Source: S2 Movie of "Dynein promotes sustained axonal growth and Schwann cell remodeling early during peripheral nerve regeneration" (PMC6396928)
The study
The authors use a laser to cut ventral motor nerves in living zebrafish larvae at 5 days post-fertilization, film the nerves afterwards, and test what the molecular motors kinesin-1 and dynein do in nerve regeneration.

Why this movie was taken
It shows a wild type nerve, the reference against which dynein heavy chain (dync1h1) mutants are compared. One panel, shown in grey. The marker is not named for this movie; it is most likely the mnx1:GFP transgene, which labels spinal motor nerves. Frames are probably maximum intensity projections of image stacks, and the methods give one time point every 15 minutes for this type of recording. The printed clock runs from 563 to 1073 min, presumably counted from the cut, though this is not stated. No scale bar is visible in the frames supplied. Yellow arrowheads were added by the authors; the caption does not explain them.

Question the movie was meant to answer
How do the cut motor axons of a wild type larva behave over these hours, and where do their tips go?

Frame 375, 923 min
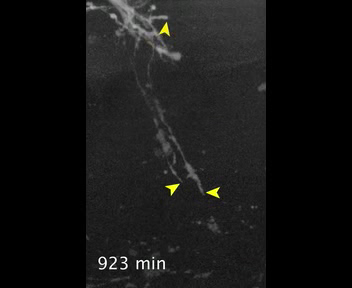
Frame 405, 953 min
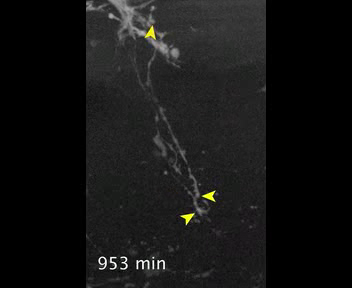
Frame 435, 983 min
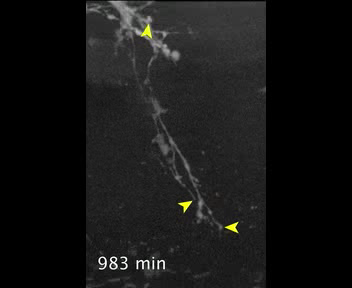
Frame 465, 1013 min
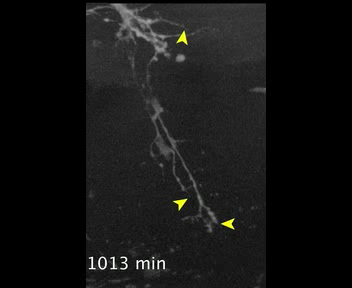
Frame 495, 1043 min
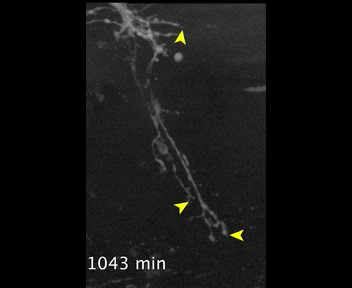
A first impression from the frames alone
A live stump rounds off its old end bulb and leaves it behind after sprouting a new route from the shaft behind it. Seen: a thread leaves the shaft behind the bulb by 923 min and thickens by 953 min. The bulb then becomes spherical, narrows at a neck at 983-998 min, and sits apart from 1013 to 1073 min. It stays a smooth, compact ball near one place and does not break into beads as the distal nerve did. Known: cut axons can form retraction bulbs that stall. Inference: the stump may discard a failed ending once a side sprout takes over, a self-amputation step distinct from Wallerian degeneration. The order (sprout first, separation later) is the interesting part. The bulb and the sprout may belong to different axons.

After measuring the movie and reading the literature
Regrowing nerve stump parts from its swollen tip
In one cut fish motor nerve, a swollen tip that had sat on the live stump for hours came to lie apart as an intact glowing ball, 75 to 90 minutes after a long new sprout appeared just behind it, but whether the two events are linked, or even belong to the same axon, was not testable.

The movie shows one wild type motor nerve, its clock running from 563 to 1073 min. The ventral stump ends in a swelling beside the gap. What follows is one bulb on one nerve; the tests that would show cause (single-axon label, photoactivation, a phagocyte marker, many nerves) could not be run.

The visible separation is real at the resolution of the movie. I measured the weakest point of the brightest path joining bulb to shaft. It was 0.61 of the bulb's brightness at 983 min, 0.34 at 998, and 0.06-0.09 at all five time points from 1013, near background. The same measure does detect the thin neck seen at 728-743 min. Afterwards the ball keeps its brightness and size for the hour filmed and does not bead. It lies a few pixels further from the stump, more than the nerve root moves.

The order is also there: short sprouts by 848-908 min, a long thread behind the bulb at 923, full separation first seen at 1013.

Several measurements go against the story as first told. The bulb was already round on a thin neck at 713-758 min, then thickened its connection. The neck rose from 0.45 at 953 to 0.83 at 968, and at 938-953 the bulb already looks apart, so the cutting time is uncertain. Its brightness fell about a quarter between 968 and 1013, perhaps because shaft left the measuring disk. Another fibre was in the gap by 833 min. The upper ending, also swollen, shortened without leaving a visible ball, so this is 1 of 2 clear swollen endings.

The likeliest account, at about 0.55, is loss of a stalled ending: the neck thins, the tip stays behind, and the neurites behind it remodel. A phagocyte or an invisible tether remain serious rivals. A discard triggered by the sprout is untested and I give it 0.08, because bulb and sprout may be different axons.

None of five other movies shows a full separation. S1 has one partial parallel, a wild type side ending whose connecting fibre fades; S3 has a lone ball of unknown origin.

The paper counts extensions and retractions and does not mention the event in the passages read. Fig 4F, close to 923 min, shows the bulb attached. Losing a useless terminal is an old idea from Cajal, reviewed with live imaging in spinal cord; passages on the same fish nerve describe sprouts and pioneers only. What is left as new is a single late, unbeaded bulb loss in this preparation.

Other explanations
1. A phagocyte bites off or carries the bulb. For: the ball moves about 5 px away on parting and then wanders; brightness falls at parting; blood macrophages are linked to secondary dieback in spinal cord (Evans 2014, seen only as cited in PMC6588497). Against: no decay of shape or brightness in the following 60 min. No marker. About 0.2.
2. A tether below detection. For: the bulb hung on a thin neck at 713-758 min and thickened again. Against: that neck was detectable by the same measure and the late one is not, 5 of 5. About 0.18.
3. Bulb and sprout belong to different axons and the order is coincidence. For: probably all motor axons are labelled, several neurites meet there, many other extensions and retractions occur. About half; compatible with the best explanation, so not exclusive.
4. A separate cell or debris lying over the stump. Against: continuous with the shaft from 563 min, tracked every time point from 668. For: looks distinct at 938-953. About 0.05.
5. Drift, focus or splice. Late frames carry a black edge from alignment, but bulb and stump part relative to each other and both stay sharp. About 0.02.

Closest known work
Nearest opened: PMC6588497, a review relaying Cajal's account that injured axons lose the terminal segment beyond a branch, plus live imaging of spinal axons degenerating both ways from a cut. Same: a live axon loses a useless end. Differs: mammalian CNS, elimination up to an existing branch. Left as new: a fish motor stump bulb parting late (by 1013 min) as one ball without beading, with a sprout visible first; one case.
PMC6008306 (passages read): same preparation; 2-6 sprouts extend and retract, a pioneer crosses, followers join. No bulb loss in the passages returned.
PMC3780720 (passages read): zebrafish lateral line cut, acute degeneration at both ends and stump regrowth; no late bulb separation in the passages returned.
PMC7957880 (opened by keyword): only reference entries returned.
PMC5109185 (abstract only): calpain-dependent fragmentation proximal to an optic nerve crush, acute.
Axosome shedding (Bishop 2004) is from memory only; searches did not find it.

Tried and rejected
First automatic bulb tracker jumped to the stump after 968 min; replaced by seeded centroids. Debris registration was useless: one version included the printed clock and gave zero shifts, the other hit search limits; only nerve-root shifts are used. One registration run failed with an error. A distal debris sum was contaminated by growing axons and arrowheads, so 'the distal nerve beaded, the ball did not' rests on the eye for the distal nerve. A small round ball near the nerve root (about x 150, y 10, from 713 min, gone by about 968) may be another shed ending or a loop seen end on; unresolved and not counted.

